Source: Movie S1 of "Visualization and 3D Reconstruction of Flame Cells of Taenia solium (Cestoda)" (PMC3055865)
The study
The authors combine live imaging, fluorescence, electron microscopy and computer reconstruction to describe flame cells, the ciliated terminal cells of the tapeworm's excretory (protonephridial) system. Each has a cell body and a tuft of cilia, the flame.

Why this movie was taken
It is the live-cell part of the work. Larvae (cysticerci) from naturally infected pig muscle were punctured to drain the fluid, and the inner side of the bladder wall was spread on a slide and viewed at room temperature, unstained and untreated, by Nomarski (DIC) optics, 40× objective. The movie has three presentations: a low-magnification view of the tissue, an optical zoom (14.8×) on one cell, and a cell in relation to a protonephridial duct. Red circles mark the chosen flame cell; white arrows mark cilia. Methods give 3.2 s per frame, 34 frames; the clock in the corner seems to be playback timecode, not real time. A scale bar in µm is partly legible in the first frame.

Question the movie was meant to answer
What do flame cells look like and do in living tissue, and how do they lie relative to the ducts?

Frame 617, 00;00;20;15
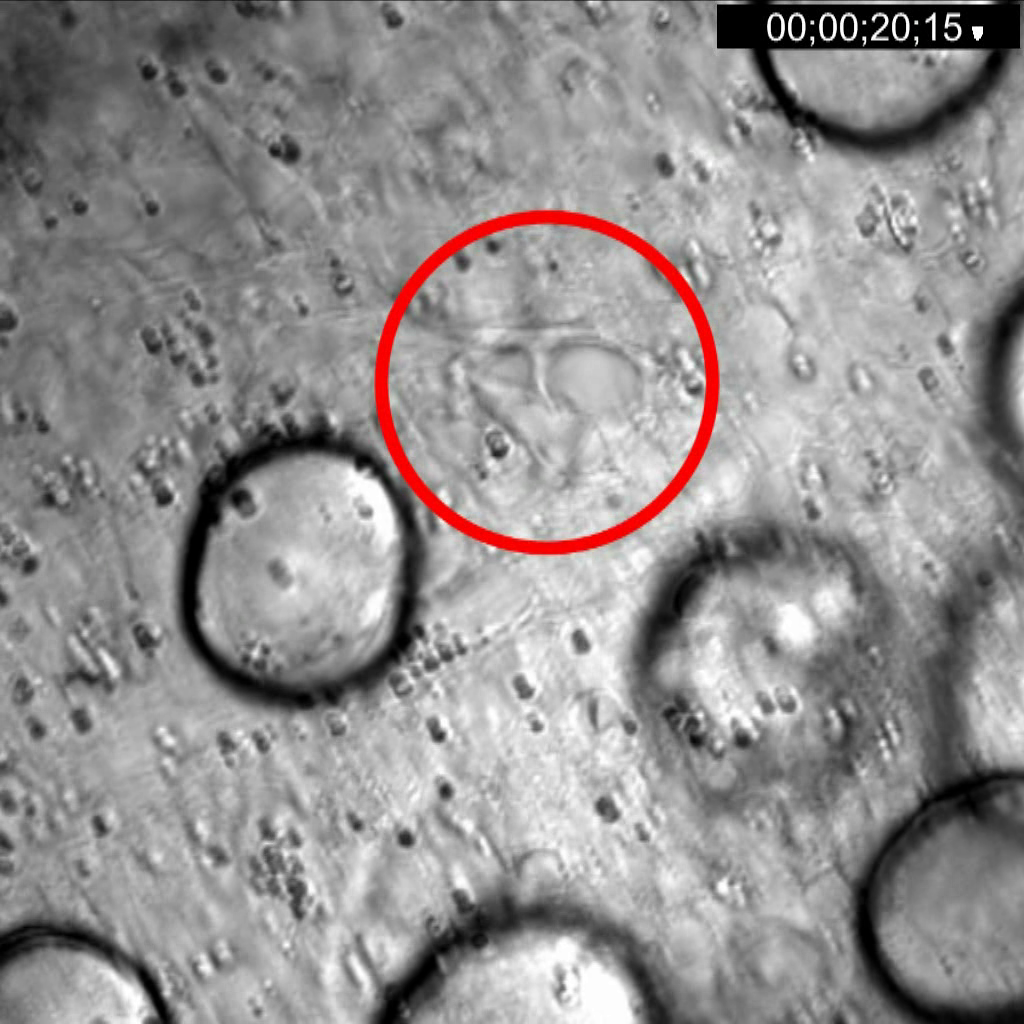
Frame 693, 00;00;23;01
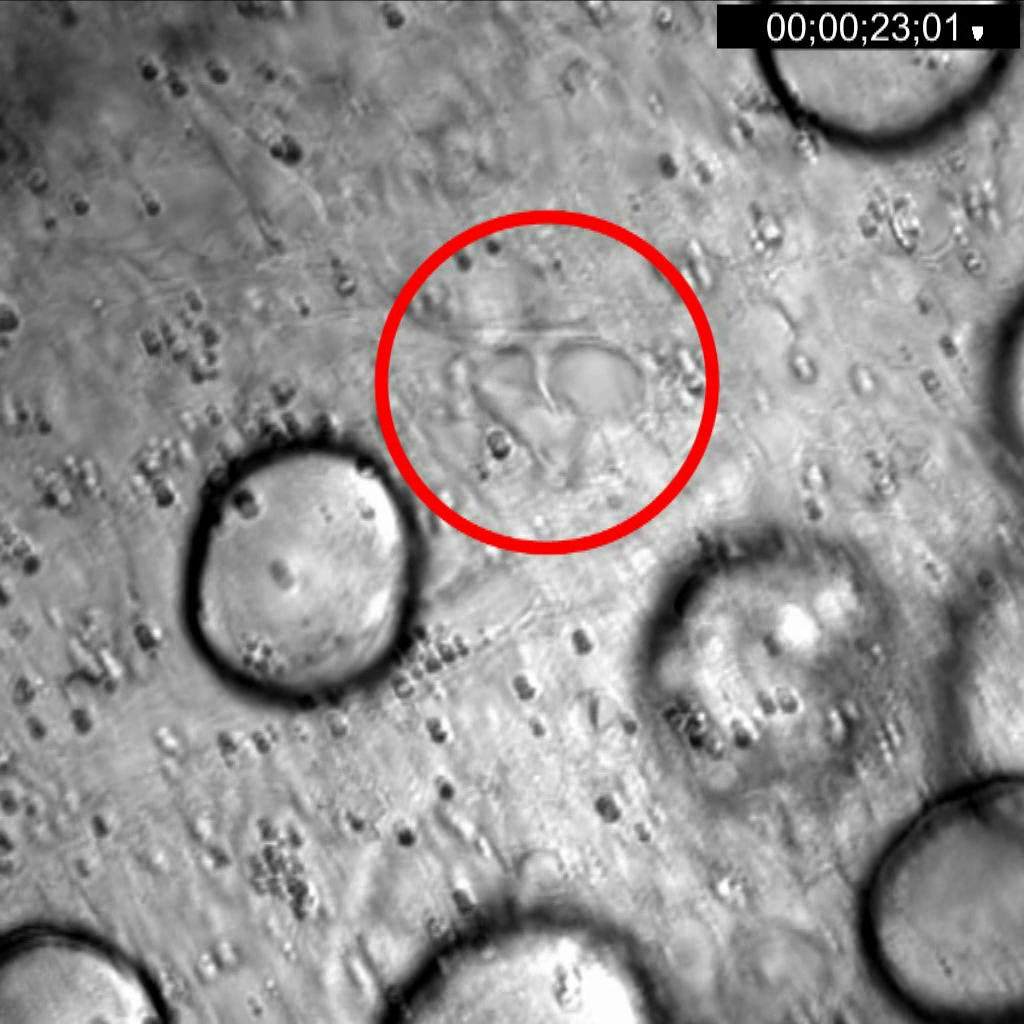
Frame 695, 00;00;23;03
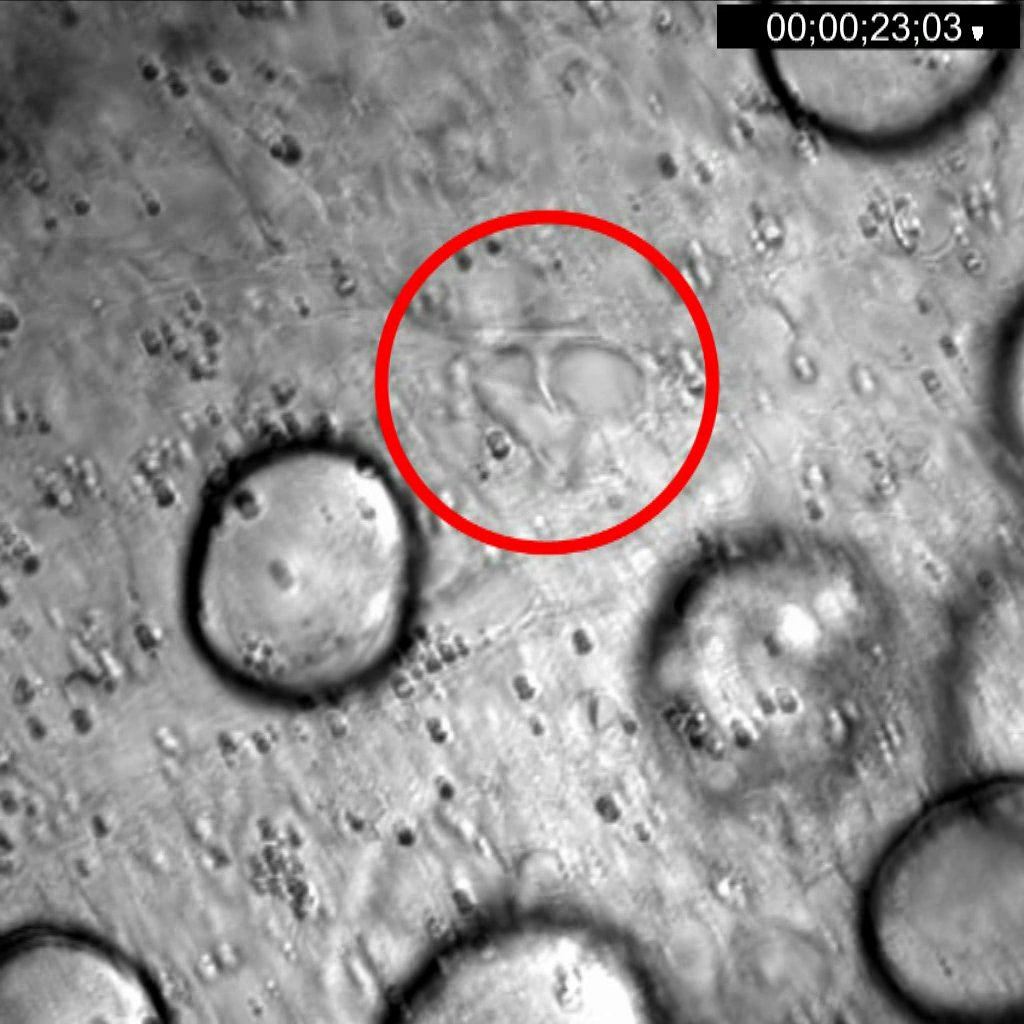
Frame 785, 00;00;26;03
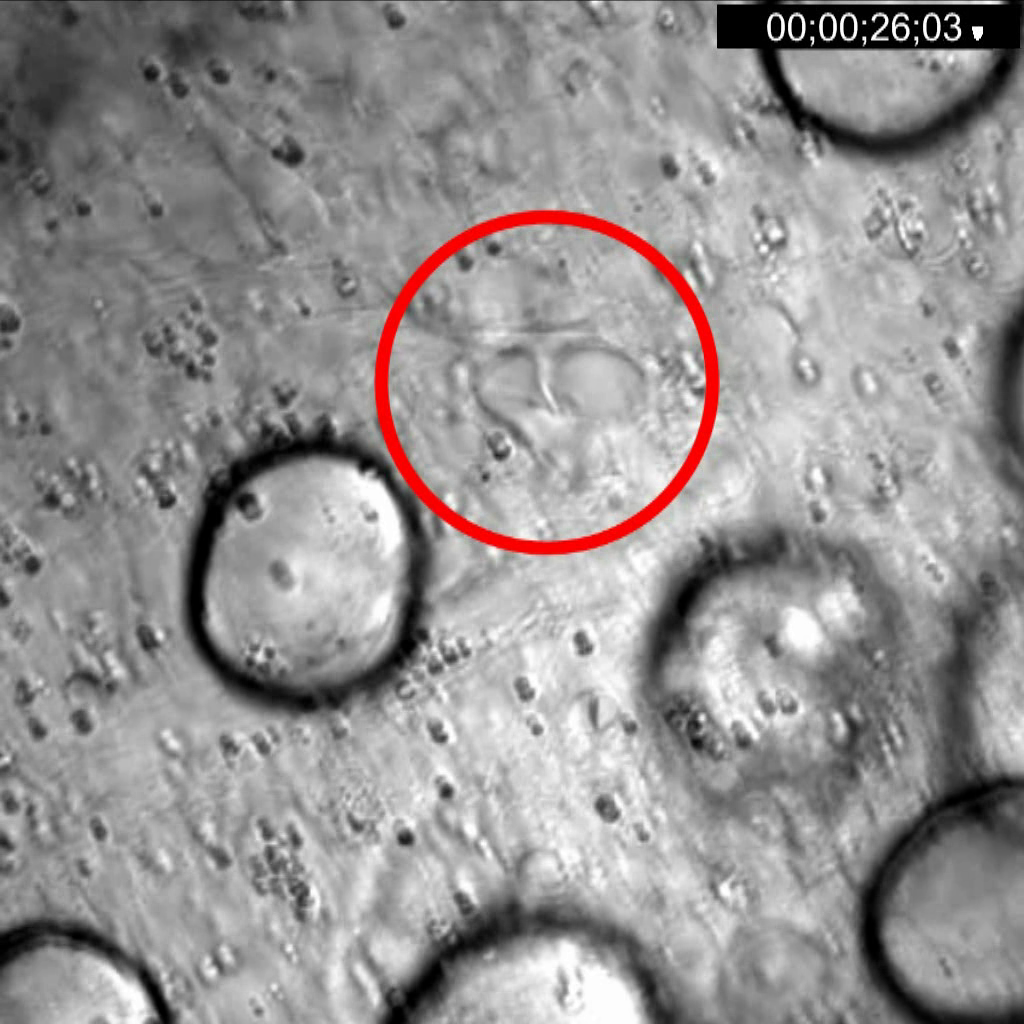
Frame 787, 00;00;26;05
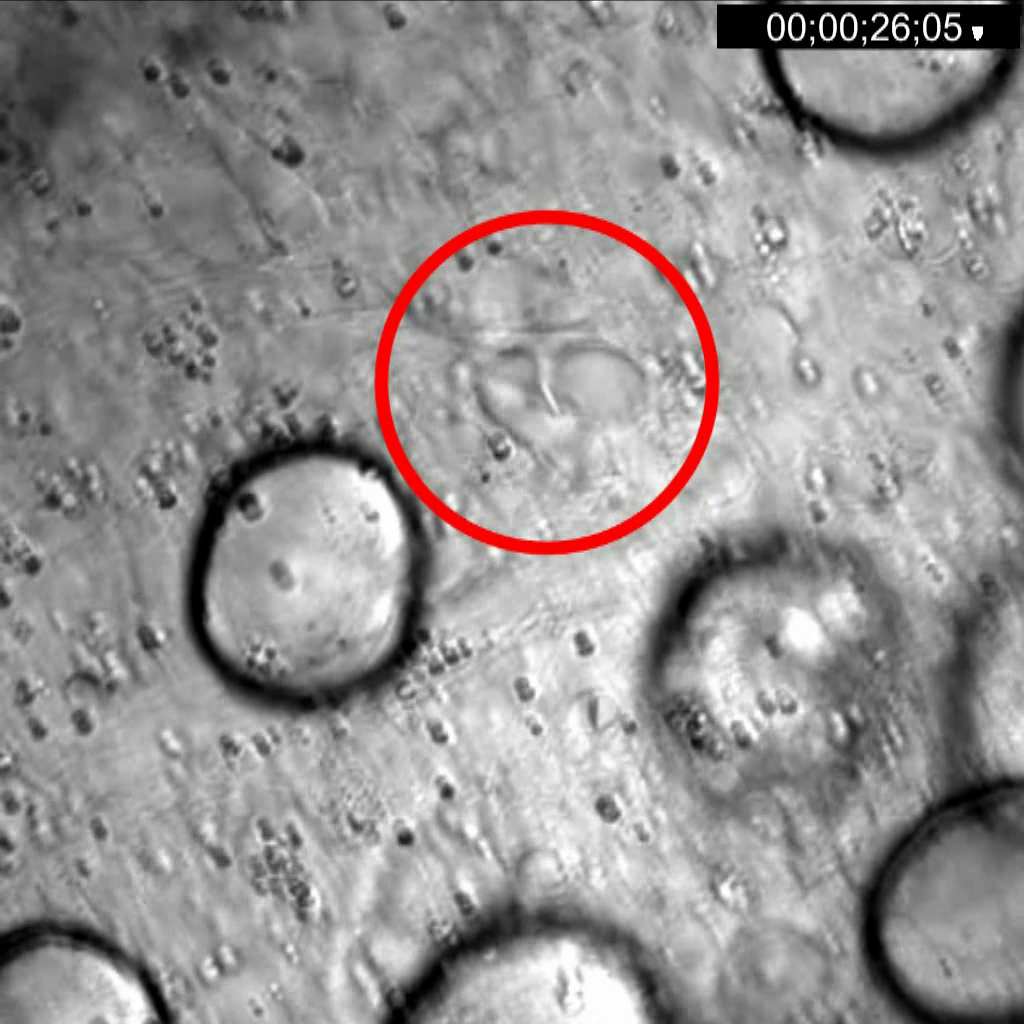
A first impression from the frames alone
A second, unmarked structure that may be another active flame. Seen in the close-ups: a short dark sliver with a pale triangular patch and a fine curved line beside it. It looks crisp around frames 536, 706 and 804-853 and softer or differently proportioned around frames 585-658. Neighbouring granules keep roughly the same form. Established: flame cells occur in numbers along tubules, and a tapering tuft sampled every 3.2 s should appear as a small wedge of varying shape. Inference: this may be a second flame cell that the authors did not mark and my notes missed. If real, it allows two flames in one field to be compared for synchrony and orientation. Focus or compression flicker is the main alternative, because the structure is only a few pixels wide.

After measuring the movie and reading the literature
The suspected second flame does not beat
A small wedge-shaped mark near a beating excretory cell in a tapeworm larva looked as if it might be a second beating cell, but it kept one shape in all 31 time points measured and, for its contrast, changed less than any of 227 granule sites.

In flatworms, flame cells carry tufts of flickering cilia at the ends of the excretory tubules. In the third part of this movie the authors circle one such cell in the bladder wall of a pork tapeworm larva. The first reader thought a small wedge outside the circle might be a second, unmarked flame, because it seemed to turn crisp, then soft, then crisp again.

Two things cannot be tested here. No stain marks the wedge, so its identity stays open; and the field was filmed once, so nothing can repeat it. The only other movie opened is a rendering.

The wedge is there: a dark sliver with a pale triangle beside it and a fine curved line over both. It does not behave like a flame. In 31 of 31 samples it keeps one shape, each matching its average at 0.995 or better. Relative to its contrast it changes by 3% from sample to sample. None of 227 granule sites changes less (median 8%), while four patches of the circled flame change by 33-41%. In absolute grey levels 27% of the granule sites are steadier, but none of the 51 with comparably strong contrast. The alleged softening at frames 585-658 is absent.

Could the test miss a small flame? I shrank the real flame's signal, blurred it, set it to the wedge's contrast or weaker, and planted it in quiet tissue. All 60 plants varied more than the wedge. The reverse does not hold: a few granule clusters also vary strongly (2 of 227 reach 0.256 of contrast), so variability by itself would not identify a flame.

What remains is a slow rise in contrast, from 0.94 to 1.10 of the average; 8 of 41 neighbouring sites rise as much or more. Moving focus is the natural guess, since the caption says the tissue's contractility shifts the focal plane. But the wedge runs opposite to the neighbours' average (r -0.80, or -0.33 once slow trends are removed), so that cause is inferred and not shown.

I viewed every figure and Figure S1; none shows this structure, and the text does not mention it. The caption already says several flame cells move in the first presentation. The nearest other paper opened filmed flame cells in a related tapeworm by the same preparation. Nothing biologically new is left.

So the proposed comparison of two flames has no second flame at this spot. A flame cell that has stopped beating is not strictly excluded, but the wedge looks much smaller than the marked flame and nothing identifies it as ciliary.

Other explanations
1) A second beating flame: about 2%. FOR: wedge-like outline; flame cells are numerous (Figs 1-3). AGAINST: 60 of 60 planted small flames varied more. 2) A resting, dead or damaged flame cell: about 3%. FOR: a tapered core under a dome loosely recalls Figs 2I and 5B. AGAINST: by eye it is several times smaller than the marked flame, and nothing shows cilia or a duct connection; untested by stain. 3) A beat locked to the 3.2 s sampling: below 1%; needs exact locking over 31 samples while the circled flame in the same scans varies. 4) Compression or reduced-size frames behind the reader's impression: plausible, not isolated; edge strength shows only steps of a few percent. 5) Field-wide focus index driving the changes: not supported in simple form, since the candidate's contrast runs opposite to the neighbour mean; different height or tilt is possible but untested.

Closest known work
PMC3055865 (opened): same movie; reports several moving flame cells in presentation 1 and one in presentation 3; says nothing of this structure or of synchrony. PMC4468188 (opened): live flame-cell video by the same preparation in Taenia crassiceps, with altered shape and motion under androgens; different species and treatment, movies not seen. Neither describes a static wedge. What is left as new: nothing biological; only the measurement that this one mark is still. Other hits judged by title and opening, not opened.

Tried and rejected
First registration script gave nothing, and a check gave the map but no numbers; replaced by faster code. Affine registration left about 1.4-1.6 px median residual in the end samples, so comparisons use local sub-pixel registration and second differences. A first planting test had lower contrast than the candidate (17-21), so I repeated it at matched and lower contrast. A focus-drift explanation was tested and came out weak (r -0.80 raw, -0.33 detrended). Search for another unmarked flame in presentation 3: the strongest sites, a bead-like granule cluster near x 200, y 360 and a bright doublet near x 756, y 407, look like shifting grains, not a tapered tuft; a lower-left site shows grains too (by eye). Presentation 1 has several active patches outside its circle, unclassified; the caption already says several flame cells move there.

